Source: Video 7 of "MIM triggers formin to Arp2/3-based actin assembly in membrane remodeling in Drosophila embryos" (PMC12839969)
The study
The authors deplete, overexpress or truncate DMIM, an I-BAR domain protein, and examine actin, endocytosis and plasma membrane shape during the syncytial nuclear divisions, when nuclei divide beneath the embryo surface without full cell boundaries between them.

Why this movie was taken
It is one of a set comparing full-length DMIM with truncated forms. Here a living embryo in nuclear cycle 12 expresses, from maternal Gal4, only the I-BAR domain (no central or WH2 domain) fused to GFP. Gray shows DMIM-IBAR-GFP, the only marker; nuclei are not labelled. The large panel appears to be the grazing (surface) view, and the narrow top and right panels the sagittal (depth) views; the file does not label them. It covers interphase to metaphase; the printed clock runs from 00:00 to about 17 min over 21 frames (last digit hard to read). Scale bar 5 µm.

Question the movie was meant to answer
Where is the I-BAR domain fragment found in the embryo, and does its distribution change as the nuclear cycle proceeds?

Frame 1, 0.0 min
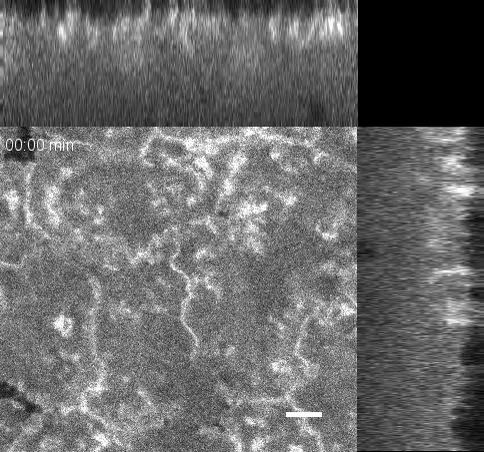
The embryo at this stage is a syncytium: its nuclei sit just beneath one continuous plasma membrane and divide without full cell boundaries. In other work, each nucleus and its centrosomes organise an actin-rich apical cap with villus-like membrane folds in interphase. As the caps expand and meet, the membrane between them folds inward as furrows, deepest around metaphase, keeping neighbouring spindles apart. Growing these furrows requires actin remodelling balanced against membrane delivery and endocytosis. I-BAR domains bind acidic phosphoinositides such as PI(4,5)P2 and favour outward-curved protrusions; in MTSS1-family proteins the WH2 domain binds actin monomers. Expressing the I-BAR domain alone tests whether membrane binding is enough to place the protein, and whether that placement follows the nuclear cycle.

At the start the I-BAR fragment is already at the cortex. It marks irregular patches, probably folded or villous apical membrane, and thin, wavy, incomplete boundaries. These could be young furrows or remnants of the last division's furrows, since in other work a new cycle begins before old furrows have fully retracted [PMC5786337]. The depth views confine the brightest signal to a superficial layer, with short strands reaching inward over a dimmer cytoplasmic haze that suggests an unbound pool. No nucleus excludes that pool yet, and two rounded zones beneath the surface look slightly brighter than their surroundings. The nuclei have probably only just left the previous mitosis and not restored their barrier.

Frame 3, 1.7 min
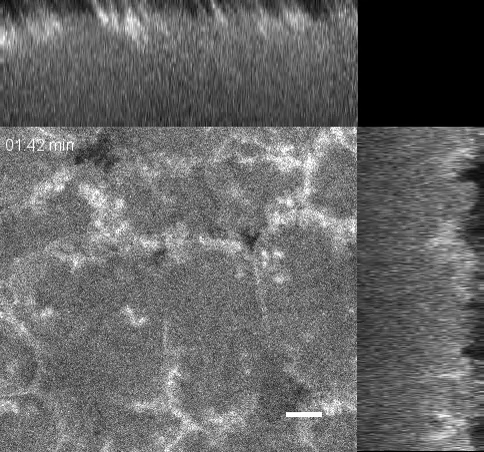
The apical membrane keeps its folded, I-BAR-labelled layer, but the surface view now cuts beneath part of it. The scattered patches persist through about 0.9 min; by 1.7 min they are sparser, and broad, ragged bands line several borders and meet at junctions. In depth, the bright superficial layer covers about as much of the surface as before, while the embryo surface has risen by roughly 1 µm since 0.9 min, which puts the imaged plane deeper under the caps. The plainer cap interiors are therefore better explained by the plane passing below the apical folds than by the fragment moving to the borders. Some folds may also gather at cap edges, but this cannot be separated here.

The depth views show a scalloped surface, and the unlabelled gaps at some borders are probably extracellular space in grooves between bulging caps. The thin, wavy boundaries fade rather than become complete, so furrows are not growing; this would suit remnants of the last division retracting.

The cortex also slides sideways, by about 2 µm to 0.9 min and about 8 µm more by 1.7 min. That movement during the depth scan may explain the slanted strands. In other work, nuclei move collectively after metaphase and anaphase onset [PMC3813724], so the slide may be flow left over from the previous division.

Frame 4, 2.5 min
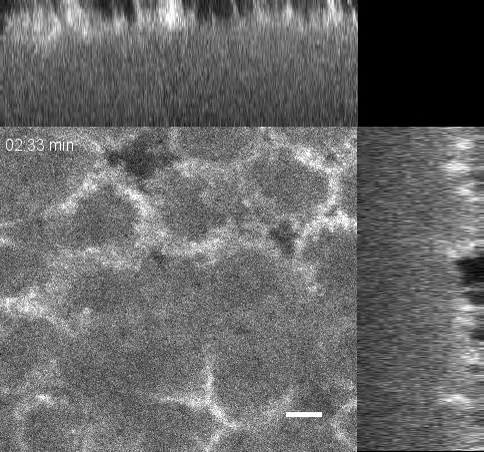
The caps now show as rounded domes cut below their tops, with the I-BAR fragment along their flanks as curved rims and a clear three-way junction, while cap interiors hold only the diffuse cytoplasmic level. The apical patches have not disappeared. In depth, the superficial layer above the imaged plane becomes brighter and covers more of the surface than at 1.7 min, and the surface itself has risen to the edge of the imaged volume. The change from patches to rims in the surface view is thus largely a deeper cut through the same domed, folded membrane. The fragment still marks both the apical folds and the cap flanks, so the I-BAR domain alone can place protein on this membrane, although endogenous DMIM may help.

The network remains incomplete: the middle of the field has almost no borders, and thin lines seen there earlier are gone or faint. Shallow furrows lying above the imaged plane would explain this as well as real loss. Depth views show signal flanking dark grooves between caps, without furrow deepening. The cortex has slid about 5 µm further in the same direction, but the strands stand more upright, which supports scan movement as the cause of their earlier slant.

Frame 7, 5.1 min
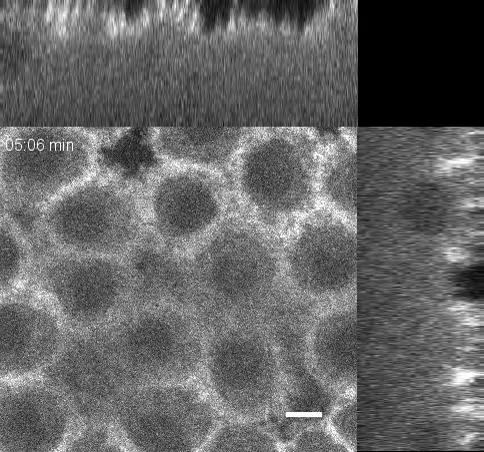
The nuclei now exclude the I-BAR fragment's cytoplasmic pool and stand out as round, dim bodies. No dim body was visible at any depth in either section at 0.9 to 2.5 min. Faint discs appear at 3.4 min, at roughly 80% of the cytoplasmic level, and by 5.1 min their centres fall to about 70% and they measure about 6–7 µm across. Probably nuclei that have left mitosis are restoring their barrier and swelling; in other work, fly blastoderm nuclei expand rapidly during interphase [PMC4967450]. Nuclei rising toward the cortex, or a deeper cut, could add to the contrast in the surface view, but the depth views support a real change.

Around the nuclei, the fragment forms broader, more continuous collars, probably the sloping flanks of domed caps cut in cross-section. One small unlabelled gap between caps shrinks and disappears by 5.1 min, fitting caps pressing together. The sharp three-way junction has blurred, and central borders remain faint, so a thin, mature furrow network has not formed. Depth views still show the fragment concentrated in the superficial layer, with one strand reaching deeper, too little to establish general furrow growth.

The cortex has also reversed its earlier slide and begun to move back.

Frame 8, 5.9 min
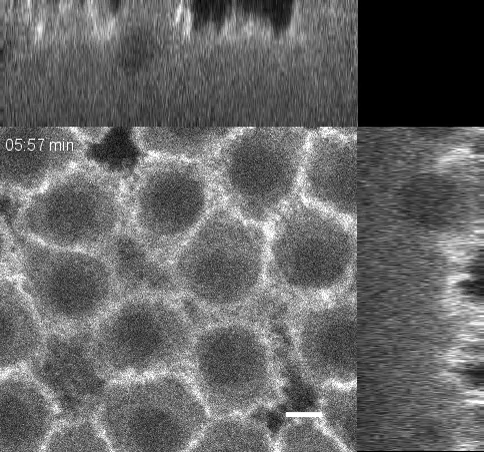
Neighbouring caps now appear to meet along sharper borders, and the I-BAR fragment condenses from the diffuse collars of 5.1 min into thinner, straighter lines. The central cap, barely outlined before, gains clear edges and a bright three-way junction, while several round territories become polygonal. Probably caps pressing together bring their membranes face to face, and the fragment labels both closely apposed sheets as an early furrow. The imaged plane crossing the borders at a better depth would also sharpen them.

Contact is not uniform: irregular dim areas between some caps become more distinct, probably grooves not yet closed, so the closing gap I noted at 5.1 min does not represent the whole field.

Nuclei still exclude the fragment, arguing that their envelopes remain intact. Both depth views now show a dim nucleus beneath the cortex, yet membrane signal stays above or beside it. The borders are better organised across the surface, without clear inward lengthening.

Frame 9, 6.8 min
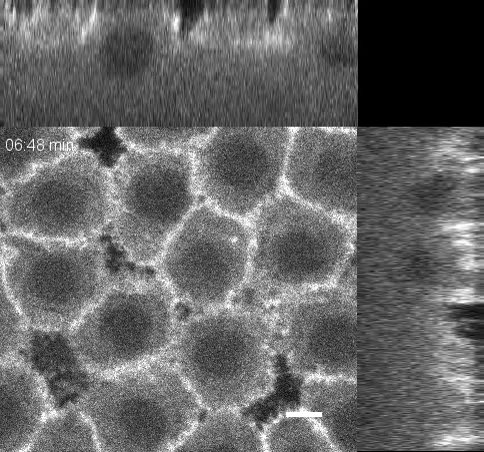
Neighbouring caps now share longer stretches of border, and the I-BAR fragment follows them in a nearly closed polygonal network. The central cap, partly outlined at 5.9 min, is ringed almost completely. Where caps have not met, the broad dim areas resolve into sharper, darker gaps: one breaks into a narrow, beaded slit, and small round voids remain near junctions. Probably opposing membranes are zipping together unevenly and trapping extracellular pockets. The voids could also be folds or vesicles cut in cross-section.

Furrows also begin to lengthen inward. In both depth views the lower edge of the labelled membrane lies roughly 1 µm deeper than at 5.9 min, if depth and surface share a scale, and it reaches beside the upper half of the dim nuclei, with one stretch showing as a continuous band cut along a border. The bright superficial layer persists above. Further sliding of the cortex means these sections may cut different borders, but both views change together, which drift alone would not predict.

Nuclei still exclude the fragment, more strongly than at 5.1 min, so mitotic envelope breakdown is not evident. One bright spot inside the central cap may be a membrane fold or vesicle.

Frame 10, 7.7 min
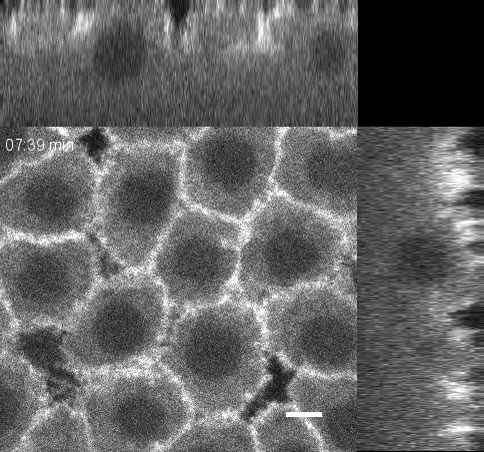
Caps continue to close against one another, and the I-BAR fragment follows the joined membranes as thinner, straighter lines. The beaded slit beside the central cap shrinks to a small, faint triangle at a junction, the small round voids are largely gone, and two of the larger gaps narrow. This supports the uneven zipping proposed at 6.8 min, probably driven by cap expansion pushing extracellular space out from between opposing membranes. The largest gap stays open, so closure is still local.

Furrows keep lengthening. In both depth views the labelled membrane reaches a further 0.7 to 1 µm inward, with more upright strands beside the upper part of a nucleus and a scalloped surface between caps. Drift changes which borders are sectioned, but this is the second successive gain seen in both views. Grooves taper inward, so a slightly deeper cut could account for part of the narrowing of the gaps.

The fragment remains at the borders and in the superficial folded layer, with a cytoplasmic pool. Nuclei still exclude it, so their envelopes probably remain intact.

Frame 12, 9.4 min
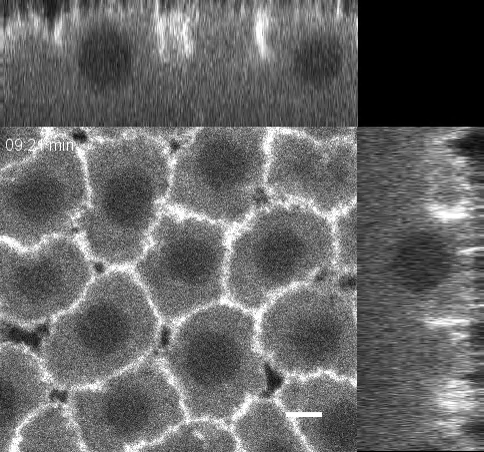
Furrows between caps keep their inward growth, with the I-BAR fragment lining them more brightly. In depth, the short, ragged strands of 7.7 min become brighter and more upright, and several reach roughly mid-height of the adjacent nuclei. The gain since 7.7 min is modest, clear in one depth view and absent in the other, so ingression that began around 6.8 min is probably slowing, although drift still changes which borders are cut.

Across the surface, caps join along sharper, brighter borders. The largest gap narrows by 8.5 min, then splits into two pockets as the caps between them touch. Nuclei sit slightly deeper and their cross-sections look a little smaller, so the plane does not cut deeper through them, which argues that the closure is real. Closure is not one-way: a slit opens between two central caps, and small voids reappear at junctions, where several membranes must meet.

The brighter borders probably reflect more stacked membrane, more bound fragment, or both. Nuclei still exclude the fragment, giving no sign of envelope breakdown.

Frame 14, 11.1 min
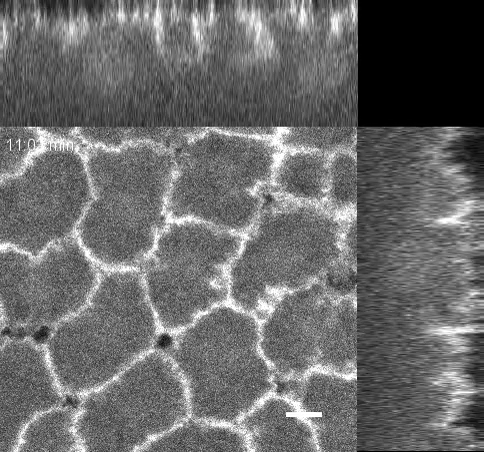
The nuclei have lost their barrier to the I-BAR fragment, marking entry into mitosis, probably prometaphase. They are still dim at 10.2 min, although those at one side of the field are already paler. By 11.1 min every dark disc is gone, and in depth the former nuclear regions look slightly brighter than their surroundings. A change of focal plane would not fill the nuclei in the depth views. In other work, fly syncytial mitosis is semi-closed: nuclear pores disassemble and admit soluble proteins while much envelope remains around the spindle. The fragment's cytoplasmic pool probably entered this way, and fewer organelles there could explain the slight excess.

At the borders, the fragment stays bound through this transition. Caps keep closing: the large triangular gap nearly disappears, and others shrink to round junctional pockets. Bright kinks now jut from a few central borders, probably surplus membrane folds or obliquely cut furrows. Furrow depth changes little overall, with one slanted strand reaching slightly deeper.

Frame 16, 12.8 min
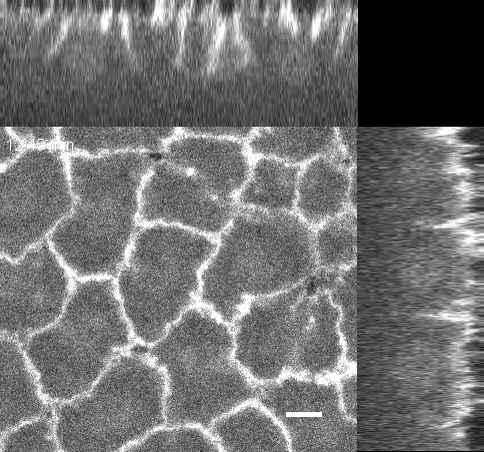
Furrows between caps now reach further inward, as expected on the way to metaphase, with the I-BAR fragment lining their length. In depth, the broad, ragged strands of 11.1 and 11.9 min become thin and sharply defined by 12.8 min. The longest extend slightly deeper and flank rounded, slightly brighter zones, probably spindle regions filled with the soluble fragment. Drift still changes which borders are cut, so the gain in depth is tentative, but several strands share the new shape. Above them the superficial layer of labelled folds brightens.

Caps also finish closing: the round junctional pockets shrink to slits or vanish, though one slit near the top of the field persists. The kink on a central border retracts into a straighter line, perhaps as surplus folded membrane is drawn into the furrow or taken up.

Within one large territory, separate spots at 11.9 min become a faint beaded line nearly spanning it by 12.8 min. That territory held a single nucleus at 10.2 min, and the line passes over the place where it lay. It is therefore probably an apical fold pushing down across one cap, rather than a furrow between two nuclei.

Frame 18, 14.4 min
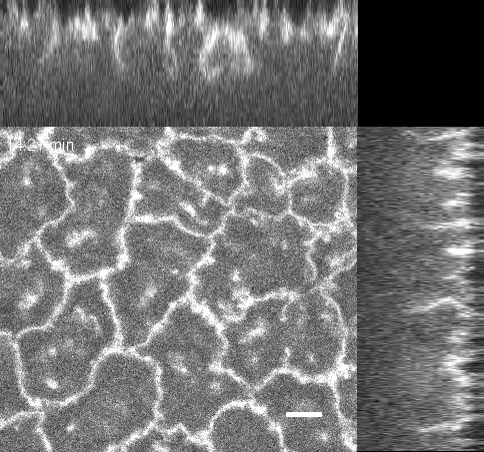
Apical folds bound by the I-BAR fragment now push down into the caps, while the furrows between them persist. At 13.6 min most interiors hold only the cytoplasmic pool, although the depth views already show a bright folded layer just above the imaged plane. By 14.4 min short bars, curved ridges and spots appear across many territories, and borders look rougher. Over the same interval the apical surface sinks by roughly 1 µm while the furrow tips stay put or edge slightly deeper. The folds therefore reach the plane because the cap surface sinks or its folds deepen, not because they form from nothing, and a movement of the whole embryo would have shifted the furrow tips too. Endocytic tubules are another possibility. Control embryos carrying a general membrane marker also show patches inside closed caps late in the cycle, so the fragment need not cause them.

The beaded line of 12.8 min becomes continuous by 13.6 min across a cap that had one nucleus, so it probably remains a cap fold. One pair of strands joins into an arch, probably an obliquely cut furrow wall.

This is 3 to 4 min after the nuclei lost their barrier. Since envelope breakdown to reformation takes about 3 min in cycles 10–12 in other work [PMC3813724], the nuclei could be in metaphase or already in anaphase; chromosomes are not marked.

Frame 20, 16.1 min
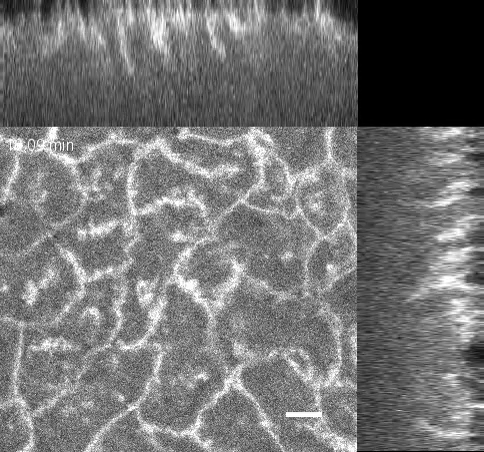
The caps keep gathering folded membrane, and some folds now extend across them or join their borders. A short bar inside one left-hand cap holds its place at 15.3 min, then lengthens into a ridge reaching the border by 16.1 min. Near the centre, scattered patches consolidate into thick arms around a small pocket. Individual folds persist and grow over successive time points while the apical surface stays at about the same depth, so a shift in focal plane does not explain them. Surplus apical membrane is probably buckling, with the I-BAR fragment bound along the folds.

The furrows begin to shorten. They are still near their deepest at 15.3 min, but by 16.1 min the strands end about 1 µm or more nearer the surface in both depth views. Borders first thin at 15.3 min, then several become broader, wavier or patchy, including one right of centre that had been continuous. In other work furrow retraction starts at anaphase [PMC5786337], so these nuclei have probably passed metaphase. The cortex distorts at the same time and strands lean, so scan movement could add to the blur, but tilting a strand sideways would not by itself bring its tip closer to the surface. The fragment still marks furrows, folds and a cytoplasmic pool.

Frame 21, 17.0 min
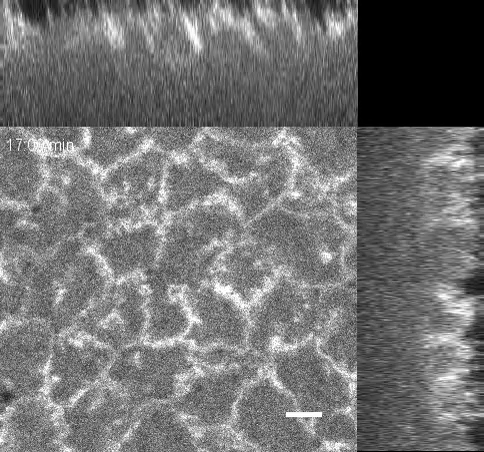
The furrows between caps are less continuous and remain short, consistent with continuing disassembly. Several borders that the I-BAR fragment traced as solid lines at 16.1 min become broad, beaded or faint. Around the small central pocket, the upper-left wall breaks into weak patches while the lower V-shaped arms stay bright. In both depth views, the longest strands end nearer the surface. Retraction of this kind follows anaphase onset in other work [PMC5786337], as membrane is taken up or returned to the surface, although nuclei do not yet visibly exclude the pool again. The cortex also slides about 4–5 µm, which can blur borders and slant strands, and brings different borders into one section. The slide runs in the same direction as at the start of the movie, as if a similar phase of the cycle were returning.

Folds inside caps persist, and the fragment stays bound to both folds and furrows. Over the movie it stays on the folded apical layer throughout, adds cap borders and lengthening furrows, and keeps a cytoplasmic pool that enters nuclei at mitosis. Membrane binding therefore seems enough for cortical targeting, although endogenous DMIM may contribute. In the companion movie of full-length DMIM, the cortical signal is lost at mitosis, so the domains missing here probably let the protein leave the membrane.

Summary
The syncytial fly embryo separates its dividing nuclei by reshaping one shared plasma membrane, and the I-BAR fragment follows that membrane. At 0.0 min the fragment marks superficial patches and wavy, incomplete boundaries, probably apical folds and young or leftover furrows, and no nucleus excludes the soluble pool. Nuclei begin to exclude it at 3.4 min and stand out by 5.1 min, probably restoring their barrier after the previous division. Caps then meet unevenly: borders sharpen from 5.9 to 7.7 min while unlabelled gaps, probably extracellular grooves, shrink. Furrows lengthen from about 6.8 min, reach mid-height of the nuclei at 9.4 min and are deepest at 13.6–15.3 min, probably keeping neighbouring spindles apart. By 11.1 min the nuclei admit the soluble pool, marking mitotic entry. At 14.4 min apical folds push down into the caps. By 16.1–17.0 min furrows are shorter and patchier, which fits retraction at anaphase or later, although chromosomes are not marked.

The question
The movie answers it largely. The fragment sits at the cortex throughout, on apical folds, cap borders and furrows, over a cytoplasmic pool. What changes is mainly the membrane it lines: furrows lengthen from 6.8 min, reach their deepest at 13.6–15.3 min, then shorten. The early change from patches (0.0 min) to rims and collars (2.5–5.1 min) is largely a deeper cut beneath the caps, since the depth views keep a bright folded layer above the plane. The soluble pool is excluded from nuclei from 3.4 to 10.2 min and fills them by 11.1 min. Companion movies sharpen the answer: full-length DMIM is cortical in interphase and prophase but becomes cytosolic at mitosis, and the fragment lacking the I-BAR domain is cytosolic throughout. The I-BAR domain is thus needed for, and appears enough for, cortical placement, while the missing parts probably allow release at mitosis. Changing affinity cannot be told from more membrane per area, and endogenous DMIM may help.

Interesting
1. Caps seal unevenly, leaving pockets that split, shrink and sometimes reopen (6.8–12.8 min). Junctions where several caps meet may seal last. I am fairly sure gaps close, less sure why. Testing: an extracellular dye with a membrane marker, comparing wild-type and fragment-expressing embryos for delayed sealing.

2. Folds enter the caps late, after furrows are deep. One begins as spots at 11.9 min and becomes a continuous line by 13.6 min over a cap that held a single nucleus. Control embryos with a general membrane marker show late patches too, so this is probably a normal step, though the fragment could exaggerate it. Confidence in the folds is good; their cause is a guess. Testing: a PI(4,5)P2 sensor, endocytic dye and histone marker, with and without a membrane-binding mutant.

3. The cortex slides about 16 µm in the first 3.4 min, returns about 13 µm by 14.4 min, then starts out again at 17.0 min. Nuclei are known to move collectively after metaphase and anaphase onset [PMC3813724], so this may be flow from successive mitoses rather than stage drift. Confidence is moderate. Testing: a wider field with a histone marker, tracking nuclei against the eggshell.

